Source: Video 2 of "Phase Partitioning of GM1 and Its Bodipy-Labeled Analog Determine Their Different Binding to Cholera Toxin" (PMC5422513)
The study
The authors combine atomistic simulations with binding experiments to ask how the membrane environment affects binding of cholera toxin B subunit (CTxB) to its lipid receptor, the ganglioside GM1, and to a fluorescent GM1 analog.

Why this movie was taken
To follow CTxB from the moment it is added to phase-separated giant plasma membrane vesicles (GPMVs) prepared from RBL cells, which contain liquid-ordered and liquid-disordered domains. Left panel, red: Fast DiI, a marker of the disordered domains. Right panel, green: Alexa 488-labelled CTxB (final 400 ng/ml, added at time 0). Time-lapse confocal images of the equatorial plane, at 10°C. The legend says one image every 5 s, but the printed clock runs from 00:00 to about 01:26 (last digit hard to read) over 44 frames, about 2 s per frame. No scale bar is visible.

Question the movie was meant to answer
When does CTxB signal appear on the vesicle membranes, and how does its location compare with the Fast DiI-marked domains over time?

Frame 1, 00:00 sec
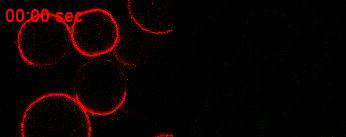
These giant vesicles are plasma membrane blebs shed by RBL cells: they carry the cell's own lipids and membrane proteins but, in other work, lack a functional cytoskeleton and active membrane traffic. In the cold, such membranes separate into a tightly packed, cholesterol- and saturated-lipid-rich liquid-ordered (Lo) phase and a looser liquid-disordered (Ld) phase, which Fast DiI prefers. GM1 sits in the outer leaflet with its sugar headgroup exposed. CTxB is a pentamer with five GM1-binding sites, so it can hold several gangliosides at once and bind very tightly. The experiment asks when toxin arrives from solution and which phase holds it, since the surrounding lipids may affect both where GM1 resides and how accessible its headgroup is.

At the moment of addition, the membranes are already phase-separated. The central vesicle has a DiI-rich Ld cap on its lower side, while the rest of its contour is nearly DiI-free and presumably Lo; its upper-left neighbour also has a DiI-poor stretch. Two others are marked almost continuously where visible, so any Lo domain they have probably lies outside this optical plane. CTxB has no clear membrane signal yet; the barely perceptible outlines cannot be distinguished from background or DiI bleed-through.

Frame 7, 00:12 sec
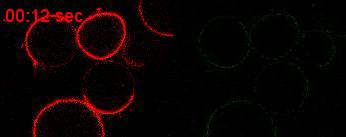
CTxB has now reached the vesicles and begun binding their outer leaflet. Faint, broken toxin contours emerge at about 6-8 s and are clear by 12 s on all five vesicles in the cluster, while the interiors stay dark, as expected for a protein that cannot cross the membrane. The short lag probably reflects mixing and diffusion. At 400 ng/ml, roughly 7 nM pentamer, few GM1 sites would be filled this early.

The signal is not DiI bleed-through: the small vesicle on the right, nearly DiI-free along its far side, carries toxin there. The Lo bias is present as soon as toxin can be detected. On the central vesicle, DiI-poor membrane rises above background by 8 s, whereas the bright Ld cap is still near background at 12 s. The two strongly DiI-marked vesicles bind CTxB too, so DiI-rich membrane is not excluded.

The membranes are already soft. The upper DiI-rich vesicle becomes a tilted oval by 12 s, and thin DiI-bearing projections, probably tubules, extend from the upper-left vesicle from about 6 s, one from its phase boundary at 10 s. With so little toxin bound, these shapes probably come from slack membrane or flow. The Ld caps stay in place.

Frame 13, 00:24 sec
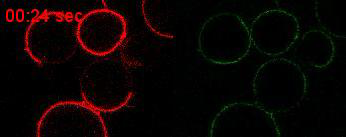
CTxB keeps accumulating on the outer leaflet. The faint, broken contours of 12 s have become brighter, almost continuous outlines by 24 s. The rise is gradual with no plateau, so binding sites are probably still filling.

The Lo bias is now plain on two vesicles. On the central vesicle, toxin follows the DiI-poor upper membrane and flanks, with the Ld cap at roughly a third of that signal. On its upper-left neighbour, the DiI-poor lower and right edges are about twice as bright as the DiI-marked left side. Both phases of one vesicle face nearly the same solution, so the bias must come from the membrane: more GM1 in Lo, more accessible headgroups there, or the toxin gathering several GM1 at once. The last is plausible because, in other GPMV work, a monovalent CTxB bound both phases equally [PMC8402489].

The almost continuously DiI-marked vesicles also brighten, showing that DiI-rich membrane can bind toxin; perhaps their GM1 has little Lo phase to enter. A short projection comes and goes at the top of the upper one, which rounds up by 14 s and then changes shape again, so it remains slack. Ld boundaries hold their positions, so toxin is decorating existing domains without visibly remodelling them.

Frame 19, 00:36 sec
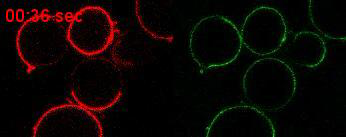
CTxB is still accumulating on the outer leaflet without a clear plateau: the toxin outlines roughly double on every vesicle from 24 to 36 s, while the interiors stay dark. The gain is faster than in the first 12 s. Binding from a constant supply would start fastest and slow as GM1 fills, so toxin is perhaps still mixing in around the vesicles, although displayed brightness may not be strictly proportional.

The Lo bias holds steady. On the central vesicle, toxin covers the DiI-poor top and flanks, and the Ld cap brightens in proportion, staying near 0.3 of the Lo level, so both phases are filling at a constant ratio. The small right-hand vesicle has toxin on its DiI-poor outer side and a gap where faint DiI marks the inner side. The almost fully DiI-marked vesicles also keep brightening, so DiI-rich membrane is not free of accessible GM1.

DiI-rich projections flicker beside the upper DiI-rich vesicle from about 28 s, probably attached tubules or small vesicles crossing the focal plane. At 36 s a knob carrying both markers appears at the upper-left vesicle's phase boundary, where thin DiI projections were already seen at 10, 16 and 20 s, so it is probably the same attached tubule returning. Domain boundaries otherwise persist as the cluster drifts.

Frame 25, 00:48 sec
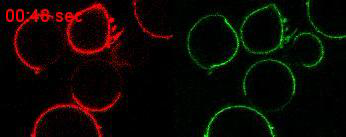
The upper DiI-rich vesicle deforms strongly while CTxB continues to load. Nearly round at 36 s, it flattens on its right side within seconds and by 48 s is pear-shaped, with a pointed top. Beside the flattened side, short projections change shape between frames and carry both DiI and toxin; several connect to the vesicle, favouring attached tubules over passing debris. A tense vesicle stays round, so this one probably has spare membrane area or is being pulled by a tether. Clustering of GM1 by CTxB could contribute, but in other systems it mainly favours inward curvature [PMC8402489], whereas these projections point outward. This vesicle also wavered, and its neighbour already had tubule-like projections, at 6-16 s when hardly any toxin was bound. Osmotic or flow effects remain possible.

Toxin outlines are still brightening, without a clear plateau. On the central vesicle, toxin ends abruptly on the left flank where the Ld cap begins, reinforcing the Lo bias; the cap gains only a little, staying near a quarter of the Lo signal. The upper-left vesicle's knob stays at its phase boundary, so it is probably attached.

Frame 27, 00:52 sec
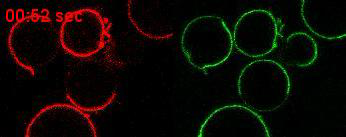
The upper DiI-rich vesicle has snapped back to a nearly round shape, showing that its pear shape was a temporary strain. Its pointed top persists at 50 s but is gone by 52 s, while CTxB still coats the contour. This weakens toxin-driven curvature as the cause, since that should not vanish while the toxin stays bound. A local pull, perhaps from a tether, may have let go, or the pear may have been a passing shape of a slack membrane; a shift in focal plane could contribute. The projections on its right side remain and keep changing shape, probably holding some spare membrane.

CTxB is still loading: outlines gain roughly a tenth over these 4 s. The Lo bias persists, and the toxin edge on the central vesicle's left flank stays where it was. The upper-left vesicle changes too: a short stretch of its lower-left side, within the Ld arc, becomes richer in toxin by 52 s, with DiI dipping slightly there, the first hint of another Lo patch in this plane. Its main Lo arc still meets the Ld arc at kinks, probably reflecting line tension at the phase boundary.

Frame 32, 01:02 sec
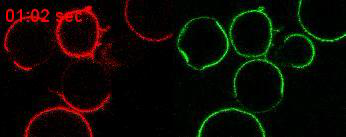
The upper-left vesicle now shows a second Lo domain, sitting within what was a continuous Ld arc. The short CTxB-rich stretch hinted at on its lower-left side becomes distinct by 56 s, and by 58 s is far brighter, nearly straight or slightly indented, and largely free of DiI, leaving two Ld segments on either side. This complementary pattern is the clearest evidence yet that CTxB favours Lo membrane. Toxin there jumps by about half between 56 and 58 s, much faster than loading elsewhere, so the domain most likely diffused or rotated into the focal plane already loaded. CTxB crosslinking of GM1 can enlarge Lo domains in other systems, but one slice cannot show growth here. The knob at this vesicle's lower phase boundary is no longer distinct.

The central vesicle also changes shape. Round until 52 s, it becomes about 5% narrower and 5% longer by 60 s, stretched along the line from its Lo top to its Ld cap, as its toxin-rich flanks straighten. Stiffer Lo membrane and line tension around the cap could favour this in a vesicle with spare area, but contact with neighbours or a focal shift could contribute.

The upper DiI-rich vesicle's right-hand projections become simpler while a knob carrying both markers appears at its top from about 56 s. Toxin outlines are roughly a quarter brighter than at 52 s, so saturation is not evident, and the central cap stays weak.

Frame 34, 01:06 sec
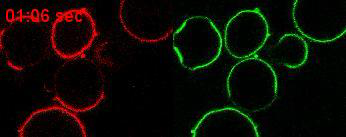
The upper-left vesicle now reveals a third Lo domain, so its membrane is divided into several patches rather than one cap. A CTxB-rich stretch emerges on its upper-left side at about 64 s and is distinct by 66 s, its toxin signal nearly doubling as DiI there falls, although the clock and panel edge partly hide that arc. Between this patch and the lower-left one, a short DiI-marked Ld segment with little toxin bulges outward, while both Lo stretches are nearly flat. Stiffer Lo membrane and line tension at the boundaries could produce this faceting. The domain probably moved into the focal plane already loaded, since 2 s is too short for binding to double it; toxin-driven domain growth remains possible but unproven.

The upper DiI-rich vesicle smooths into a tilted oval as its longest side projection shortens to a stub, suggesting that a tubule retracted or left the plane. A bead carrying both markers sits between it and the central vesicle, perhaps a tubule end. The central vesicle keeps its elongated shape, and toxin still largely avoids its Ld cap. Outlines on most vesicles gain roughly another tenth over these 4 s, so loading continues.

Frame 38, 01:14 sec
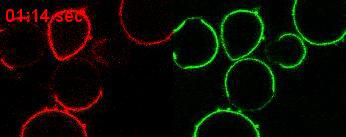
The upper DiI-rich vesicle deforms again, so its membrane is still slack. Its tilted oval becomes angular by 72 s and by 74 s a teardrop tapering toward the central vesicle. A tether or adhesive contact may be pulling there, although flow or fluctuations of a floppy membrane could also do this. Toxin bridging is unlikely: CTxB's five GM1 sites face the same side, and toxin coats the whole contour without clear enrichment at the tip. The bead between the two vesicles meets the upper one's lower-right side by 68 s and stays there through 72 s, favouring an attached bud or tubule end, then leaves view or merges with the remaining side stub.

The lower DiI-rich vesicle, which had shown only occasional small bumps, carries about four outward bumps with both markers at 74 s, probably buds or short tubules entering the plane or forming from spare membrane.

CTxB still fills the central vesicle's flanks and falls off at the Ld cap. Outlines brighten by roughly another tenth over these 8 s, more slowly than around 50-60 s, so loading is continuing but slowing as fewer free GM1 sites probably remain.

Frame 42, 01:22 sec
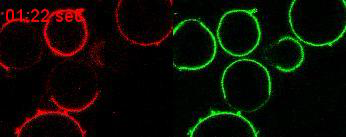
The upper DiI-rich vesicle has snapped back again: its teardrop becomes round within 2 s, by 76 s, and stays nearly round through 82 s. A narrow gap opens between it and the central vesicle, so whatever drew out the tip left no lasting bridge, and the membrane still bears CTxB all around. This argues further against stable toxin-induced curvature and fits a transient pull or floppy membrane. Its side stub is gone. The projection at its top, present on and off since about 56 s and faint at 76 s, is distinct again from 78 s, so it is probably an attached tubule moving through the plane.

The bulging Ld segment at the upper-left vesicle's top softens, most clearly by 82 s, so the faceting there is not fixed; domain movement through the focal plane could explain this. On the lower DiI-rich vesicle, the small outward bumps persist and shift along the contour, still carrying both markers, consistent with mobile attached buds.

Toxin still follows the flanks of the central vesicle, which stays elongated, and remains weak on its Ld cap, at about 0.3 of the Lo signal. Outlines gain nearly another tenth over these 8 s, so binding goes on without a plateau.

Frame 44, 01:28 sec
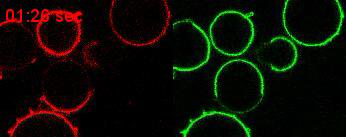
The system ends with CTxB still bound, still sorted by phase and apparently still loading. On the printed clock's last frame, about 01:26, toxin fills the central vesicle's DiI-poor top and flanks and drops at both edges of its Ld cap. The small right-hand vesicle carries toxin opposite its DiI-marked side. The fully DiI-marked vesicles remain about as bright as these Lo arcs, so DiI-rich membrane can hold plenty of toxin, and the bias is clear only within phase-separated vesicles. The movie cannot tell GM1 enrichment in Lo from better headgroup access, or from the toxin's own gathering of several GM1. The last 4 s add only a few per cent, but over the final 12 s outlines on most vesicles rise steadily at about half the rate seen near 50-60 s. Loading has slowed without reaching saturation.

The upper DiI-rich vesicle stays round, while its top projection again resolves into a small loop or hook, probably an attached curled tubule or bud storing spare membrane. The central vesicle remains slightly elongated. On the upper-left vesicle, a DiI spot appears at a kink in the toxin-coated contour in the last frame only; it may be a small Ld patch entering the focal plane.

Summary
CTxB is a pentamer that holds GM1 headgroups on the vesicles' outer leaflet, so its signal depends on where GM1 is, how accessible it is and how well the toxin can gather several GM1 at once. At time 0, several vesicles already had separate DiI-rich Ld and DiI-poor, presumably Lo, membrane. Toxin appeared faintly at 6-8 s and outlined the cluster by 12 s, while vesicle interiors stayed dark. Outlines then brightened throughout, fastest between about 36 and 62 s. Over the last 12 s most vesicles still gained at about half that rate, so loading slowed but did not saturate.

Within phase-separated vesicles, toxin favoured DiI-poor membrane from its first appearance. The central vesicle's Ld cap held about 0.3 of the Lo signal and brightened in step with it, so both phases filled at a nearly constant ratio. The cap persisted, so toxin mostly decorated existing domains. The upper-left vesicle showed additional Lo stretches at 52-66 s, probably by movement through the focal plane. The upper DiI-rich vesicle deformed at 48 and 74 s but rounded again within seconds. It had wavered similarly by 12 s, with little toxin bound, which suggests slack membrane or transient pulling rather than stable toxin-induced curvature.

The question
The movie answers this for phase-separated vesicles. Timing is clear: no convincing CTxB membrane signal at 0 s, first faint contours at 6-8 s, clear outlines by 12 s. Location is clear: DiI-poor membrane leads from the start, with the central Ld cap still near background at 12 s, and toxin stays concentrated in the DiI-poor top and flanks to 86 s. The upper-left vesicle's complementary stretches from 58 s agree. However, nearly fully DiI-marked vesicles also bind strongly, so Ld marking does not exclude toxin. One optical plane cannot separate GM1 enrichment, headgroup accessibility and multivalent clustering; in other GPMV work a monovalent CTxB lost the Lo preference [PMC8402489]. A mix-up with Movie 1 is unlikely: that movie has labelled, stacked panels, a 5 s clock and isolated vesicles. Its toxin likewise marks DiI-poor arcs, and one such arc slides around its vesicle, as proposed here for the domains that appear.

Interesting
1. Nearly fully DiI-marked vesicles bind toxin about as brightly as Lo arcs, whereas the central Ld cap binds weakly. Their DiI is at least as dense as in the caps, so they are not obviously diluted by hidden Lo membrane. Perhaps they keep GM1 in one membrane with no Lo phase to enter, or they contain more GM1. The contrast is clear, its cause uncertain. Z-stacks with an Lo marker, and warming vesicles through their mixing temperature, would test this.

2. The lower DiI-rich vesicle, with only occasional small bumps earlier, carries about four to six outward bumps with both markers from 74 s. Spare membrane or osmotic change could produce them; toxin could contribute, though in other systems it favours inward curvature. I am fairly confident of the bumps, not the cause. Test toxin-free buffer, monovalent CTxB and controlled osmolarity.

3. The phase-separated vesicles lost their round shape late. The central one lengthened and narrowed by about 5% each at 54-60 s and stayed so, its Lo flanks straighter. The upper-left one showed flat Lo stretches between bulging Ld segments; the left bulge drifted out of view and the top one softened. Stiffer Lo membrane, line tension and a loss of vesicle volume could explain this, but so could contact, domain movement or a focal shift; confidence in the cause is low. Fast three-dimensional imaging with micropipette-controlled tension would distinguish them.

